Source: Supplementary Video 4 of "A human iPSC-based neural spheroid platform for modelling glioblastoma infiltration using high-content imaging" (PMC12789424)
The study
The authors culture patient-derived glioblastoma lines (GBM1, GBM20) or a non-cancerous human neural stem cell line (NS17) with neural spheroids made from human induced pluripotent stem cells, which extend axons, and track how single cells move with and without those axons.

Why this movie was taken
It is the axon-free condition for GBM20, a line from a recurrent, previously treated tumour. By its caption, the cells are plated alone on laminin-coated wells. They are unlabelled and imaged by quantitative phase imaging (Phasefocus Livecyte), so grey brightness is phase signal, not a fluorescent marker. Coloured outlines are the software's cell mask overlays; the colours are not stated to report any biology. Single panel. Images were taken every 15 min for 24 h; the printed clock runs from 00:00 to 23:59 (hours:minutes). No scale bar is visible in the frames supplied. A faint grainy patch at the lower right of the first frame is not explained by the paper.

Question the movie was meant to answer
How do GBM20 cells move on laminin when no axons are present, in terms of direction and speed?

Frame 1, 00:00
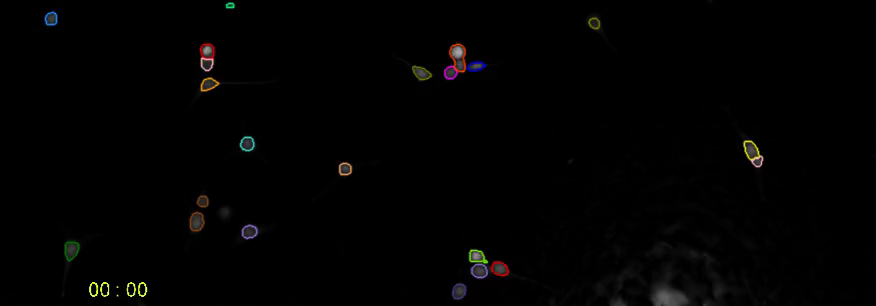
These are GBM20 cells, from a recurrent, previously treated glioblastoma, plated alone on laminin, so they have a matrix to grip but no axons to follow. Glioma cells generally bind laminin through integrins such as α6β1 and α3β1, which couple it to actin. Typically, a thin leading process extends and adheres, then actomyosin contraction and microtubule motors bring the nucleus and soma along behind. A uniform coat should support traction without specifying a direction, so heading would depend on each cell's own polarity and on contacts with neighbours. The next 24 h test how fast, and how persistently, the cells travel under those conditions.

At the start the population is sparse, about twenty outlined cells, some alone and others in twos to fours. Several are already attached and polarised: compact, tapered somas send out fine processes, in one case several soma-lengths long, and a few have processes at both ends. Others are round with no visible process, and may be still spreading, between migratory steps or preparing to divide. Phase signal reflects optical thickness and dry mass, so the brightest round cells in two of the groups are probably thick and weakly spread; mitosis or poor health is also possible. One frame cannot show which processes lead, or whether touching cells are sisters or chance neighbours.

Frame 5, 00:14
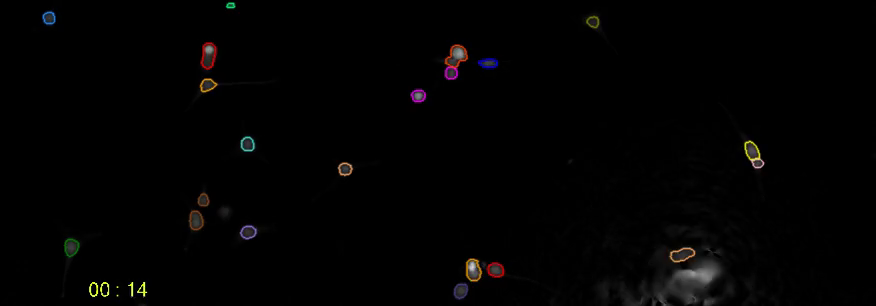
Migration is uneven from the first interval: most GBM20 somas hold nearly still while a few make a large step. The elongated cell beside the upper-middle group moves away by more than half its own length, along the side where a faint process pointed at the start. That process was therefore probably leading, with actomyosin pulling the soma forward behind it. The tapered cell to its left is gone from its old place, and a rounder, brighter cell sits about a soma-length or more away. This is probably the same cell, having released its process and contracted, but a 15-min gap cannot exclude detachment or another cell settling there.

By contrast, the cell with the longest process hardly shifts, so a long process does not by itself mean fast travel. Within the groups, neighbours rearrange and press together; two pairs now share one outline, which does not show fusion. The new outline at the bright patch may not mark a cell.

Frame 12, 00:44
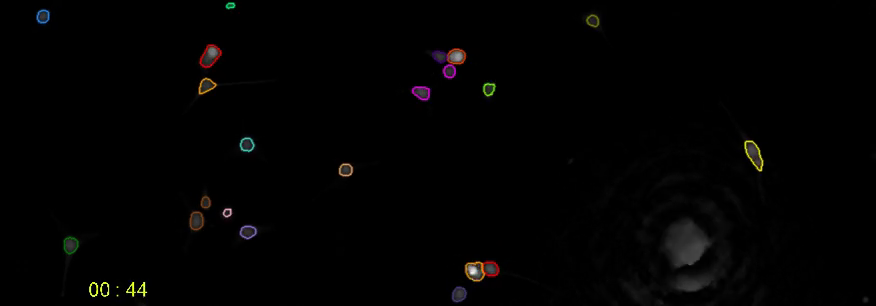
GBM20 cells are changing course within half an hour, as expected if laminin provides grip but no direction. The elongated cell beside the upper-middle group edges outward, then shifts almost sideways by about a soma-length and becomes round. It is probably the same cell, although the software gives it a new outline. Its polarity axis was probably lost or rebuilt.

A smaller cell in that group pulls clear of its bright neighbour along a fine process, then pauses, which supports process-led, stepwise traction. The nearby cell that had rounded up dims and becomes wedge-shaped, so it is probably respreading, making lasting detachment less likely.

In the lower group, the jointly outlined pair separates briefly and then closes up, which argues against fusion. Its neighbour moves in to touch them, away from its own long process, which may therefore be trailing. Most other cells, including the long bipolar one, barely travel. The bright patch has lost its outline and is probably not a cell.

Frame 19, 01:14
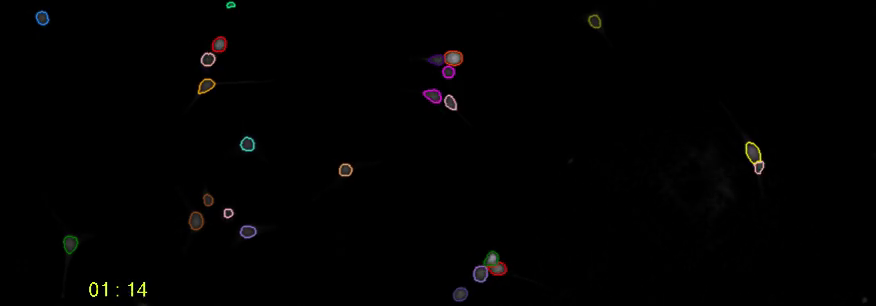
GBM20 cells on bare laminin can reverse as readily as they turn. The cell that had left the upper-middle group now comes back over two successive steps, covering roughly three soma-lengths in 30 min, and ends tapered beside the wedge-shaped cell. Its visible process points away from the group, so it is probably a trailing tail and a new front formed on the opposite side. The wedge-shaped cell advances to meet it, trailing a faint process of its own. Attraction, or simply chance, could bring them together.

Contacts remain loose. The upper-left pair under one outline resolves into two somas and draws apart, again arguing against fusion. The lower cluster's three touching cells reshuffle within 15 min, with no added cell to suggest division.

The long bipolar cell stays anchored. The small body at the base of one of its processes has its own outline again, as it had at the start; it may be a swelling or a small neighbour, and is not a product of division. Most others stay put. The bright patch has nearly vanished, further evidence that it is not a cell.

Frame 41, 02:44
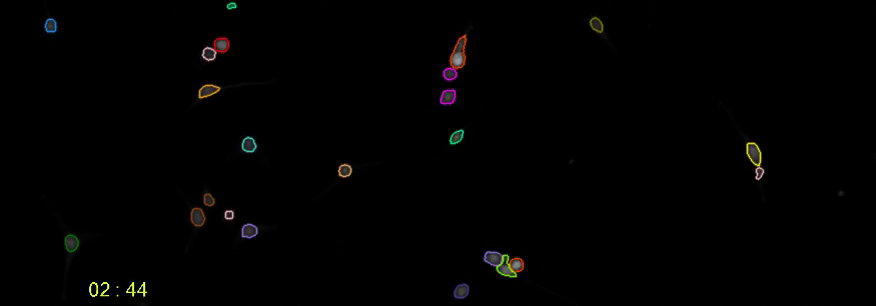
Contact between GBM20 cells is brief: the tapered cell that returned to the upper-middle group touches the wedge-shaped cell until 01:29, then has backed away by 01:44. It retreats on the side where its supposed tail pointed, so that process may have become the new front. By 01:59 it has gone about two soma-lengths; it then jumps sideways by more than a soma-length, jumps back by 02:29 and holds still as a spindle. The wedge-shaped cell does not follow, which weakens lasting attraction; contact repulsion or chance turning fits better.

Other cells use neighbours as a surface. The dim cell beside the bright round one swings around it, then elongates outward with a fine process, probably building a new polarity axis; their shared outline does not show fusion. In the lower cluster the same three cells stretch and change places, with no visible division.

The isolated upper-left cell creeps about one soma-length back towards where it started, so a cell without neighbours can also wander slowly and reverse. The long bipolar cell stays anchored; the small body beside it shifts outward along the process, consistent with a swelling but not proof.

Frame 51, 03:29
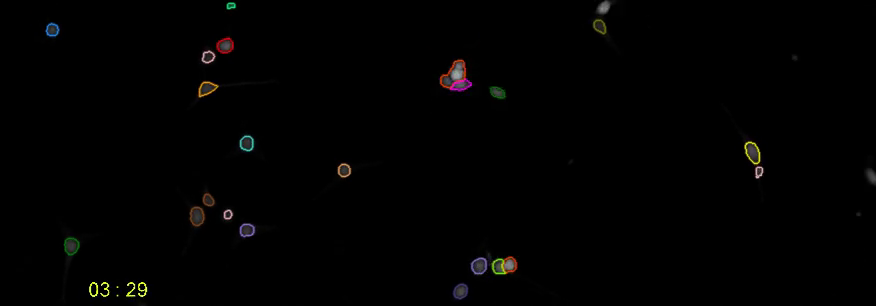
GBM20 contacts are gaining one cell and losing another, so touching a neighbour does not reliably repel these cells. The wedge-shaped cell advances on the upper-middle group, stretches with a fine process at each end, then settles against the bright cell. The dim cell on the far side shortens towards its neighbours, leaving four tightly packed somas. Adhesion or local crowding could explain this, and the earlier case for contact repulsion is weaker.

The spindle cell ends its pause, travels several soma-lengths over two steps, then slows and veers away from the group. Its shape shifts from spindle to blunt and back, consistent with polarity being rebuilt at each turn.

In the lower cluster, one cell pulls free early, lengthens, then rounds. The middle cell sends a short projection towards it, then retracts it without following.

A bright body enters from outside the field beside the upper-right cell, probably a migrating or loosely attached cell and not a division product. Most others, including the long bipolar cell, stay anchored.

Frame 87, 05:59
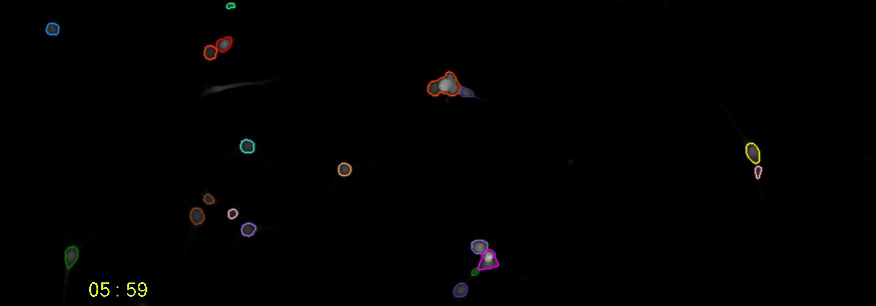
Long processes on GBM20 cells can become migration tracks after hours of anchorage. The upper-left cell with the longest process narrows and stretches from about 04:14, and by 05:59 its compact soma is replaced by a thin, bright body along that process. Its soma has probably been drawn into the process by actomyosin and microtubule motors, though extreme flattening could look similar; its lost outline need not mean it detached. The lower-left cell tapers and creeps along its own process.

The spindle cell continues away until 03:44, swerves by about two soma-lengths by 03:59, pauses, and turns back only after 04:14, reaching the upper-middle group by 04:59. It then stays for an hour, further weakening contact repulsion and favouring adhesion, attraction or chance capture.

In the lower cluster, the middle cell swings beneath its neighbours and re-extends a projection; from 05:44 the bright cell is pressed onto it and the two share one outline, with no visible fusion or division. The two upper-left neighbours also touch. The upper-right cell leaves the field, while other isolated cells barely move.

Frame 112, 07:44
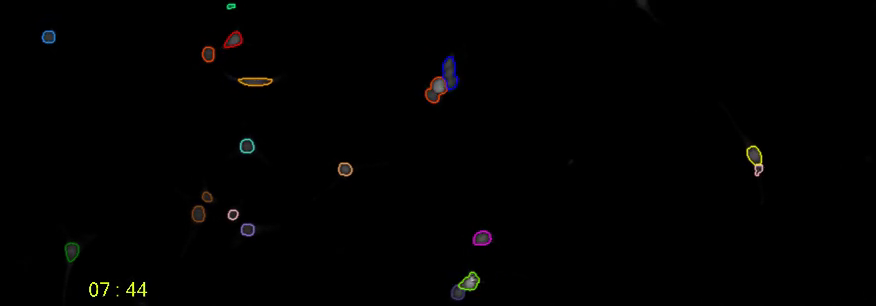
GBM20 cells show two travel modes: slow gliding along a cell's own process and quicker steps between neighbours. The drawn-out upper-left cell stays attached. Its thin body shortens mainly from the rear and slides about one soma-length along its axis, which supports soma movement through the process, probably by rear contraction.

In the lower cluster, the upper cell presses onto the bright cell at 06:14, then separates from it. The bright, irregular mass left behind probably holds two cells, since the bright and middle cells had already pressed together and only the upper cell has moved clear. It puts out short lobes, then between 07:14 and 07:44 shifts one or two soma-lengths to touch the cell below. Overlap of the two cells, rapid protrusion or blebbing could explain the lobes; neither division nor death is shown.

The upper-middle group loosens as an elongated body, possibly two cells, stretches away from the bright cell, while the upper-left pair separates. Contact therefore captures cells only temporarily. A cell with a trailing process glides along the upper edge, possibly the earlier leaver returning; most isolated cells barely travel.

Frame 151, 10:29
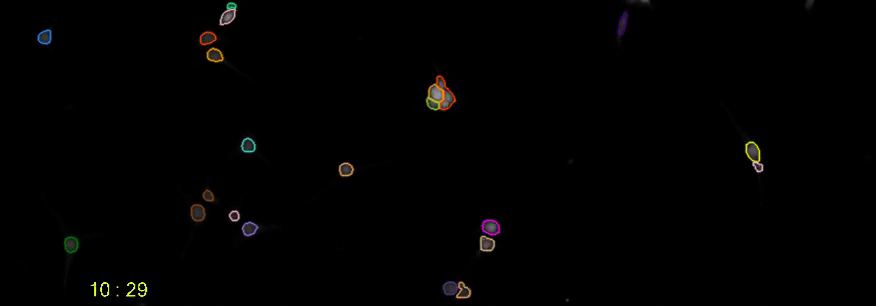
The lower cluster's bright, lobed GBM20 mass resolves into two bodies, which is the number of cells that had gone into it. It spreads sideways by 08:29 and separates by 08:59. One part stays lobed beside the dim cell; the other stretches towards the upper cell with small buds attached, reaches it by 09:59, then shortens into a compact soma against it. With the upper and dim cells this again makes four, so separation of the overlapped bright and middle cells is enough to explain it and division need not be invoked. The small buds could be blebs or swellings on a stretched process.

The drawn-out upper-left cell first slides a little further, then reverses after about 08:59. It travels two to three soma-lengths and rounds up beside a neighbour, trailing a process, so its earlier flattening was a reversible migratory state. Its brighter neighbour moves off by about two soma-lengths to the field's edge.

The upper-middle elongated body separates into distinct somas. Five are visible at 09:59, consistent with the spindle cell having joined the earlier four, and they repack tightly by 10:29, probably through adhesion. Another cell enters along the top edge; the bipolar cell and most isolated cells barely move.

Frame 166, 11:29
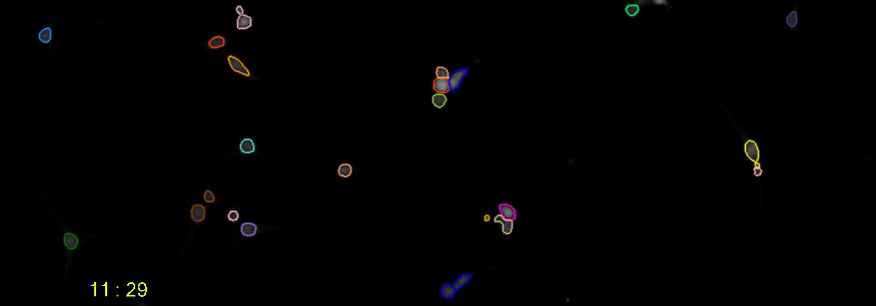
Two touching GBM20 cells can travel together on laminin. The upper pair of the lower cluster keeps contact while both somas move roughly one soma-length the same way, so adhesion or one cell's traction on the other may be coordinating them. The rear partner becomes lobed, and a tiny body remains behind it from 11:14, possibly a shed fragment or swelling left by a retracting process. Below, the lobed cell separates slightly from the dim one, rejoins it, then stretches outward towards that pair with a fine process, probably repolarising.

The formerly drawn-out upper-left cell elongates again and glides about one to two soma-lengths along its trailing process, so the same process can probably switch from rear to front. Its brighter neighbour darts in to touch the nearby cells at 10:44, then backs off by 10:59.

The upper-middle group loosens after repacking: one side stretches outward and the lowest cell begins to detach. The top-edge cell retreats and shortens, another enters farther right, and most isolated cells remain anchored.

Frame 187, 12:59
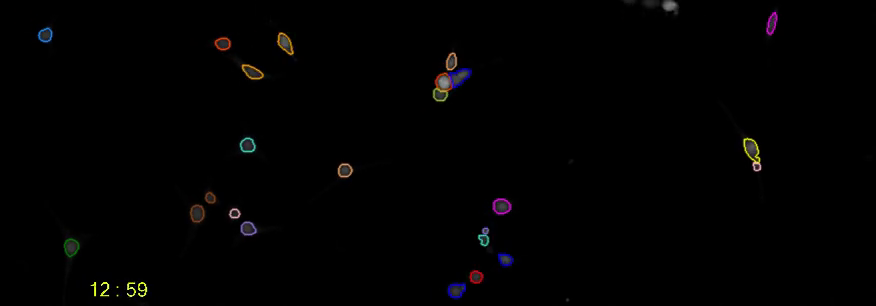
The travelling pair of GBM20 cells comes apart, so their contact was temporary too. The rear partner tapers away from its neighbour, draws out along a thin process by 11:59, then pulls its soma free by 12:14 and moves a further one to two soma-lengths towards the lower cells. The other partner rounds up and stays. Small faint bodies left at the old contact shift after the leaver by 12:59, so they are probably tethered tail material rather than fixed debris, though shed fragments or blebbing remain possible.

The lower lobed cell leaves the dim cell and stretches towards the leaver. They nearly meet at 12:29, then separate as it compacts back near the dim cell and the leaver veers aside. Contact repulsion or independent turning could explain this.

In the upper-middle group, the top cell detaches after a transient repacking. The lowest cell regains contact, so its earlier loosening was reversible. The bright upper-left cell moves outward in a late step, ending as a spindle, while most isolated cells stay anchored.

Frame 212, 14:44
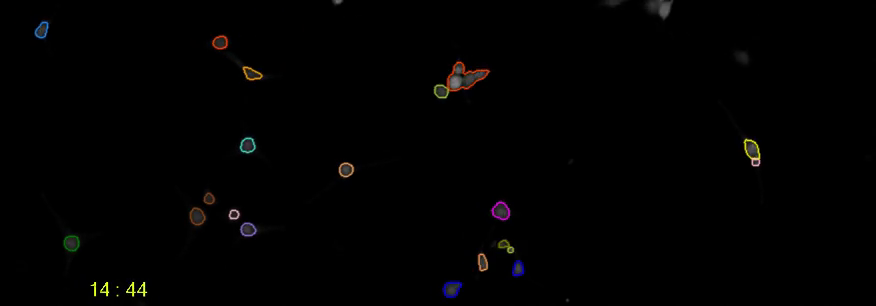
The small bodies behind the former rear partner follow it rather than staying on the laminin. They come up against that GBM20 soma by 13:29, then spread away again after 13:59 while the soma barely moves. This strengthens the case for a tethered tail being reeled in and paid out, though a small motile fragment could do the same. The lobed cell first presses back onto the dim cell, then stretches from 13:59 and pulls free by 14:44 towards the tail material, a second departure on the same side.

In the upper-middle group, the top cell returns to the bright one, so its detachment was reversible. The elongated arm swings, stretches furthest at about 14:14, then partly shortens: its front probably pulls outward while adhesion holds its rear.

The bright upper-left cell reverses repeatedly along the upper edge and has probably left the field by 14:44. The upper-right spindle travels a few soma-lengths, changing between slender and compact. Most isolated cells remain anchored, so speed still differs sharply between cells.

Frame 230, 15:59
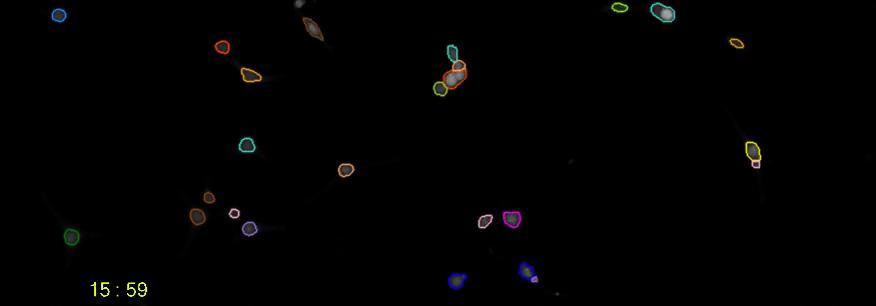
GBM20 cells keep remaking fronts and tails near one another without forming lasting contacts. The cell that had recently pulled free in the lower cluster, probably the lobed one, tapers towards the former lead partner by 14:59 and pauses. It draws out into a thin rod by 15:29, then compacts beside that partner by 15:44, having covered two to three soma-lengths. The pair end slightly farther apart with no clear contact, so contact repulsion need not explain the halt. Extension, then forward compaction, suggests an adhering front with contraction behind it.

The leaver's small bodies join its soma by 14:59 and are gathered in, favouring tethered tail material. It then flattens sideways and compacts.

In the upper-middle group, the long arm shortens and its cells repack. The top cell detaches, rejoins, and by 15:59 an extra body projects beyond the group, probably a previously overlapped cell; division is not shown. A spindle enters along the upper edge, while the bipolar and most isolated cells stay anchored.

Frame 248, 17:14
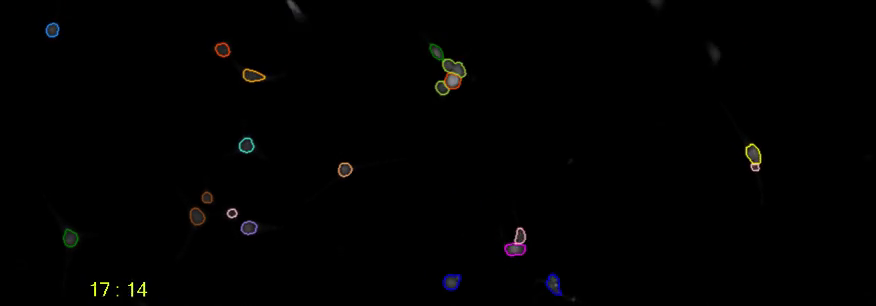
Two GBM20 cells again travel as a pair: the small cell that had halted beside the former lead partner touches it by 16:14, presses in, and swings round behind it. Both then move down the field together, the partner advancing steadily by one to two soma-lengths while broadening across its direction of travel. A wide lamellipodial front could produce that shape, with the follower held by adhesion. Crowding or pushing from behind is also possible, and the frames do not show which cell generates the traction.

The leaver, ahead and to one side, moves outward until about 16:44, throwing out short lobes, then draws back slightly and becomes tapered. Competing protrusions probably gave way to one axis.

In the upper-middle group, the top cell detaches, returns within 15 min, and stretches away again by 17:14, so its adhesion is weak and reversible. The upper-right spindle drifts inward, the bright upper-left spindle hovers at the field's edge, and the bipolar and most isolated cells stay anchored.

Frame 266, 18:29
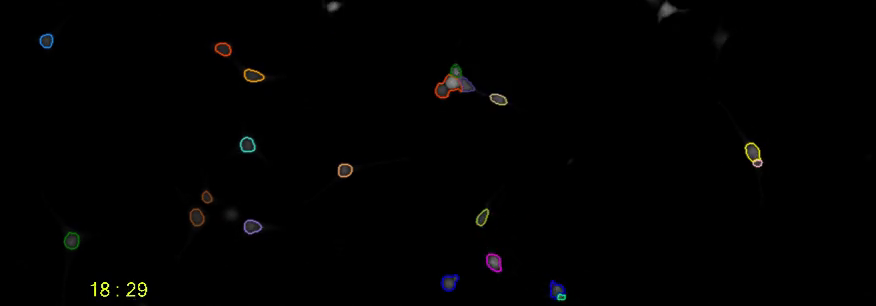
The travelling GBM20 pair breaks up, probably because the follower's rear stayed gripped to the laminin. From 17:29 the follower thins into a rod against its partner while a fine process runs out behind it. Between 17:44 and 17:59 contact is lost, and its soma shortens backwards along that process by about one soma-length, then pauses. This looks like tension overcoming a weak cell-cell contact, although contact repulsion remains possible. The partner loses its broad shape and its advance slows, so its lamellipodial-looking front was short-lived; whether the follower helped drive it is unclear.

In the upper-middle group, the top cell draws back in and a cell sits on the other side of the top by 17:44. By 17:59 one cell has left from that side and goes on over several soma-lengths. It may be the top cell after swinging across its neighbours, or a neighbour that was nearer the exit, since the cells repack too fast to follow. A group member stretches towards it by 18:29, joined by a fine strand. The former leaver extends sideways, then compacts with little net travel. Cells come and go along the top edge, including one with several processes, while most isolated cells remain anchored.

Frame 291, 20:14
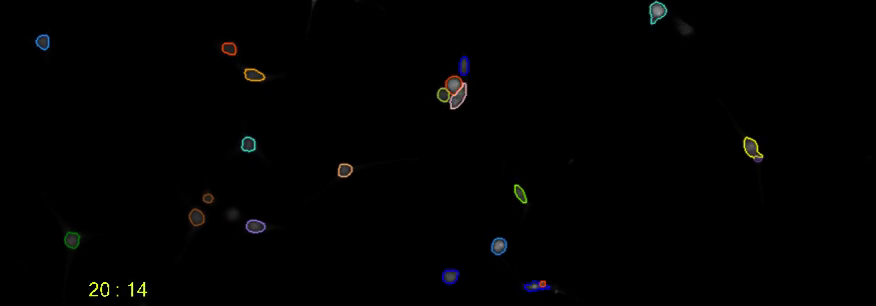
The cell that left the upper-middle group stays tethered at first, then comes back, so GBM20 excursions can be wholly reversible. It glides about four soma-lengths farther along a straight axis by 19:14, with a thin strand still reaching from its neighbour through 18:59. The strand then disappears as the traveller rounds and the neighbour compacts against the bright cell, probably by release and retraction. The traveller reverses, is probably back in the group by 19:59 after a final jump of about three soma-lengths, and projects from its top by 20:14. Its polarity was evidently rebuilt; attraction or chance could explain the homing.

The former follower extends processes at both ends at 18:44, rounds, then elongates along a new axis and glides away, ending about three soma-lengths from its 18:29 position. Its ex-partner reverses abruptly towards it by about one soma-length at 18:59, then stops without contact as the follower moves off. The former leaver flattens sideways and creeps towards the dim cell, leaving a small body behind, probably tail material.

The upper-right spindle closes on a bright incoming cell. Most isolated cells, including the bipolar one, stay anchored.

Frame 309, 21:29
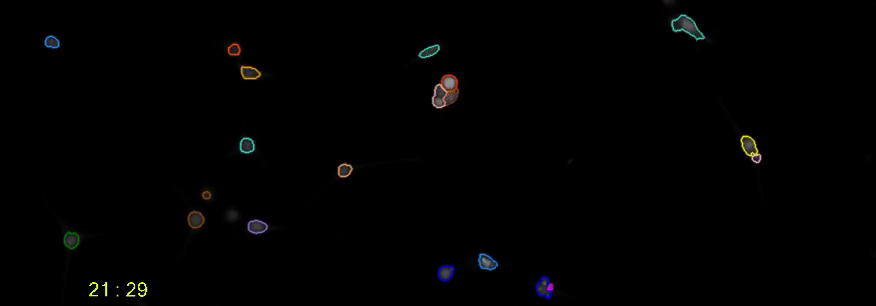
The separated GBM20 pair re-forms, so release from one another did not set up lasting avoidance. The former follower glides slowly towards its ex-partner through 20:44, and by 20:59 both lie under one outline, probably touching or overlapping rather than fused. The paired body then moves away together by roughly one soma-length. This favours adhesion or chance capture over contact repulsion as the main rule.

In the upper-middle group, the top cell edges outward, pulls clear by 20:59, then steps sideways and rounds. By 21:29 it is a spindle along a new axis with a faint process behind, so its polarity has probably been rebuilt again. The lower elongated body develops a waist and stretches into two lobes, then repacks against its neighbours. Two overlapping cells fit best; division is not shown.

The former leaver draws back from the dim cell and compacts, gathering its small bodies. The bright upper-right cell retreats to the edge, then returns and appears to meet the spindle. Most isolated cells stay anchored.

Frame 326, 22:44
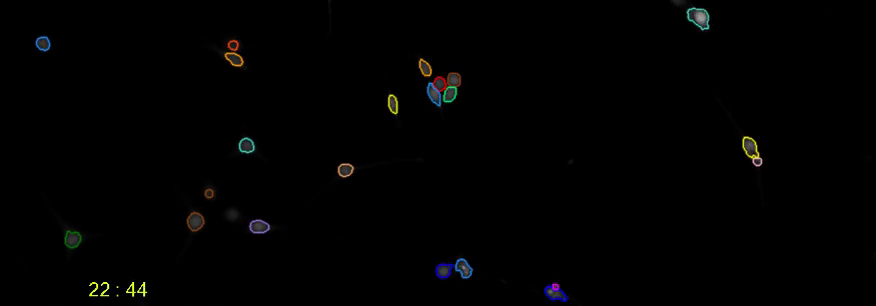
The bright round GBM20 cell in the upper-middle group has probably divided. It had been round and bright since the start, so that alone meant little, but its peak phase signal, steady for hours, has recently risen by about a third and is highest at 21:44. By 21:59 two dimmer bodies occupy its place. They stretch into a two-lobed shape and are separate, similar-sized somas by 22:44, each with about half its peak signal. The group and its earlier leaver rise from five cells, the number seen since 00:00, to six. A late thickening, then a split within 15 to 60 min, fits mitotic rounding followed by cytokinesis, though two stacked cells sliding apart could look similar and no chromatin is visible.

The leaver rounds, turns alongside the group and regains a spindle shape, while another cell on that side elongates and departs by 22:44.

In the lower cluster, the body that is probably the re-formed pair glides about one soma-length until it abuts the dim cell. The lobed cell beyond, probably the former leaver, keeps changing shape with little travel. An upper-left cell elongates and slides against its neighbour; most isolated cells remain anchored.

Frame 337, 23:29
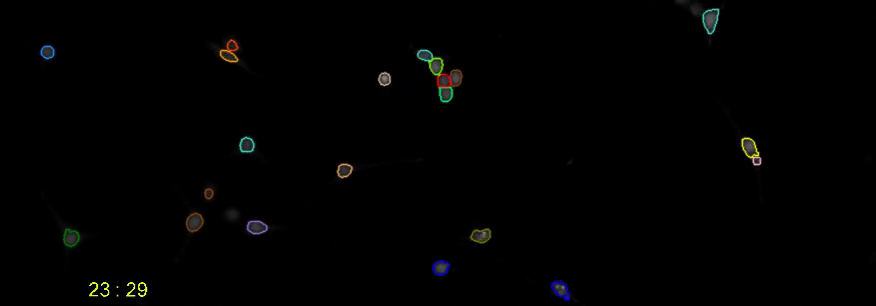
Departure from the upper-middle group is again reversible, and GBM20 cells then leave it in contact with one another. The cell that had elongated away is back against its neighbours by 22:59. A second cell compacts, then aligns behind it by 23:14, and by 23:29 both have moved outward as a short chain, with adhesion probably keeping follower to leader. Six somas still make up the group and its earlier leaver, which fits the suspected division without proving it.

The earlier leaver creeps as a spindle, then jumps about two soma-lengths by 23:14 and stays round and brighter. Contraction between steps has looked like this before; early mitotic rounding is also possible.

The probable re-formed pair leaves the dim cell quickly by 22:59, then glides more slowly and broadens, so that contact was brief too. The upper-right cell tapers inward as fainter bodies appear beside it, probably overlapped neighbours separating. Most isolated cells stay anchored.

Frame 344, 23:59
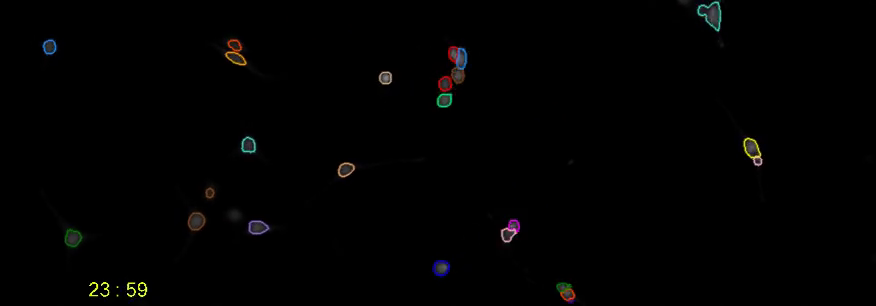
The chain of two GBM20 cells turns back within 15 min, so travelling in contact does not hold a heading either. Both somas swing sideways above the upper-middle group by 23:44, still touching, then lie side by side and meet another group member by 23:59, while the lowest cell begins to separate. Adhesion probably keeps the two together while their polarity is reset.

The probable re-formed pair glides about one soma-length per interval, then resolves into two adjoining bodies, supporting overlap rather than fusion. The lobed cell changes shape almost in place, and its split outlines do not show division. The earlier leaver stays round without cleaving, so mitosis is unproven.

Most isolated cells finish anchored. Over 24 h, laminin alone supported stop-and-go movement with frequent reversals and very unequal speeds, consistent with grip without lasting guidance; whether axons change this needs the co-culture movies.

